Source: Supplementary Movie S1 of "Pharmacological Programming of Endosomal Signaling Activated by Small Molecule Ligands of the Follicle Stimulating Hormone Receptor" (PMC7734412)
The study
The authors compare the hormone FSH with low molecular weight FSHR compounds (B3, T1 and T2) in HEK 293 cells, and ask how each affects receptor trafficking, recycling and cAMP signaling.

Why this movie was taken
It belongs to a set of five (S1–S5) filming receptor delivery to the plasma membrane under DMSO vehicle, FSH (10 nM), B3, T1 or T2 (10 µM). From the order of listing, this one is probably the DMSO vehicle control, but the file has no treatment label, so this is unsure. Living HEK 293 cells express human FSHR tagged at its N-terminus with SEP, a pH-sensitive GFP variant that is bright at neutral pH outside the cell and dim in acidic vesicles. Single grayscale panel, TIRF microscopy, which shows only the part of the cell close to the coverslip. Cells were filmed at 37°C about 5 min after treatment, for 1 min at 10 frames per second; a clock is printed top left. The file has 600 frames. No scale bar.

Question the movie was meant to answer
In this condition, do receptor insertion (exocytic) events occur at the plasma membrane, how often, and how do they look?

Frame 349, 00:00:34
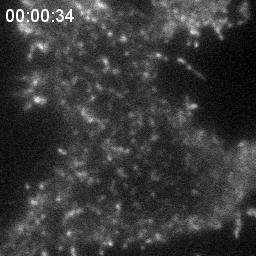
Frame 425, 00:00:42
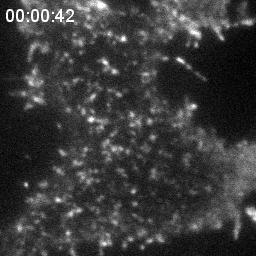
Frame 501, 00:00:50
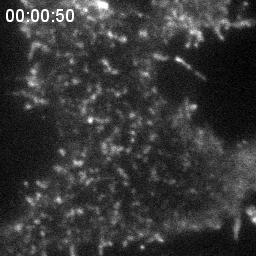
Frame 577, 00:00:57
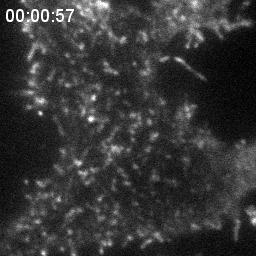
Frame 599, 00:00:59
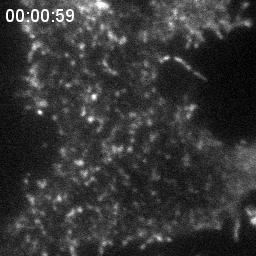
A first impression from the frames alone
Clear FSHR insertion that holds its cargo at the site for about 0.8 s before releasing it as a halo. Seen: a very bright spot appears within about 0.2 s near 55.5 s, stays compact for about 0.8 s, then spreads outward until the halo is brighter than the centre, and is dispersed by about 59.7 s. Known: SEP brightens once the carrier lumen meets neutral medium, so brightening and lateral escape report different steps. Inference: the pore may open before receptors can leave, because of a narrow pore, a coat or scaffold, or brief receptor clustering. A two-step release in a probable vehicle condition would be a useful measure of how FSHR delivery is gated. Clipping of the peak limits confidence in the plateau.

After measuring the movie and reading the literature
Receptor spot waits before spreading at cell surface
In 7 hand-checked events from 3 of 6 movies, a spot of hormone receptor lights up at the cell surface, stays the same size for about 0.4 to 1.5 seconds and only then spreads, gaining about two- to fourfold in total brightness as it does so, and why it waits has not been tested.

What causes the wait is untested: no acid pulse, second tag or unclipped raw data exist here, and the one available test of 'open pore, cargo held' came out against its simple form.

The event itself is real. In the upper-right cell, at the top field edge, a spot appears on membrane with no earlier spot within about 0.2 s at frames 556-557. For seven frames its width stays near sigma 1.9 px and its unclipped wings stay flat. From frame 564 it widens, reaching 4-5 px by 570-572, and it is nearly gone at the end. The centre is saturated and the field edge cuts the spot, but clipping cannot produce flat wings. The claim that the halo outshines the centre is within local fluctuation.

If a pore had opened fully and receptors were only held back, total signal should stay constant during spreading. It rises about 3.5-fold. Incomplete neutralisation behind a narrow pore, flattening into the evanescent field, or a docked carrier that fuses only at release could each explain this. Some gain is also seen in most immediate control events (about 1.3-1.5x in three, 2.7x in one partly clipped, none in one), so not all of it need belong to the wait.

The pattern recurs in 2 of 5 other movies: two events under FSH and four under T1, all unsaturated, compact for 0.4-1.5 s near sigma 1.5 px, then spreading with a two- to fourfold gain. Two of these dip and recover during the wait, so it is not always a level plateau. None was convincing in the B3 (0 of 40 screened spreads), T2 (0 of 3) or S6 (0 of 3) movies. Immediate events in the same analysis widen at once, so early spreading is measurable. I make no claim about frequency: the screen keeps only this one of the paper's three boxed DMSO events, it also fires on time-reversed movies (10 of 16), and the seven events were chosen by unblinded eye and fit.

Figure 3A boxes an event at this position, so the authors very probably counted it. The figure plots number, brightness and single decays, not width or delay. Plateaus before full fusion are already described for VAMP2-pHluorin in neurons, and held receptors for several neuronal cargoes. What remains is a new case, FSHR in HEK 293 cells, with one caution: the first bright frame may not be the moment of delivery.

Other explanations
1) Docked, partly quenched carrier with fusion only at release (~30%, counted inside the best explanation). For: 2-4x gain coincides with widening. Against: onset within ~0.2 s, no approach or drift in the fitted position (within ~1 px during the wait); no direct test. 2) Two carriers fusing in turn at one site, or compound fusion (~13%). For: total rises at release. Against: only three boxed DMSO events in the field, so chance coincidence within ~2 px and 1 s is unlikely, and the sequence recurs; a shared docking site is not excluded. 3) Coat, scaffold or clustering after a fully open pore (~9%). For: width held. Against: predicts constant total, which rose. 4) Clipping makes a false plateau (~5%). For: saturated centre. Against: flat unclipped wings; 6 repeats without saturation. 5) Focus or frame artefact (~3%): neighbouring spots do not change and no frames repeat.

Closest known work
Nearest: PMC7427632 (opened, passage read). Same: pHluorin events that plateau after brightening and then go to full fusion (FVFd) or kiss-and-run (KNRd). Differs: VAMP2 in developing neurons; the passage reports no signal gain at release. What is left as new is only the case: FSHR in HEK 293, with a gain at spreading. PMC4217495 (opened, passages): TfR, B2AR and GluR1 held at insertion sites (>4 s), kiss-and-run with reopening; bafilomycin gives plateau then fast decay. Differs: longer, neurons >10 days in vitro. PMC5525284 (opened, passages): separates release from diffusion for TfR and Langerin, as exponential release rather than a delay. PMC8440521 (opened, passages): tethering time and fusion mode of TfR carriers. PMC5732320 (opened, passages): same approach, SEP-LHR puffs averaging 1.46 s, no plateau described in passages read. PMC7930027 (abstract only): SEP normally too dim to show docking, which speaks against rival 1.

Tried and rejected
Constant total with delayed widening: came out against, total rises ~3.5x. Plateau from clipping alone: against, flat wings and unclipped repeats. Halo brighter than centre: not above local fluctuation. Treatment difference in delayed share: main+video2 3/12 vs video3+video4 4/144, Fisher p=0.01, withdrawn: one cell per treatment, different display gain, groups chosen after seeing the data, delayed events kept by unblinded eye, and the screen is not calibrated. In the main movie its strict threshold kept only 2 events; of the paper's three boxed events it kept this one, missed the one matching frame 198 (score 7.2, below 8) and shows no match to the third. Time-reversed null: 10 delayed hits in 16 passes, so automated delay calls alone are not evidence. Of 13 flagged candidates 6 were rejected (elongating or drifting spots, overlaps). An off-centre spot in video4 frame 88 was first taken as support for docking; its position is displaced from the detection, it was not fitted, and it is no longer used. First run of the screen crashed.

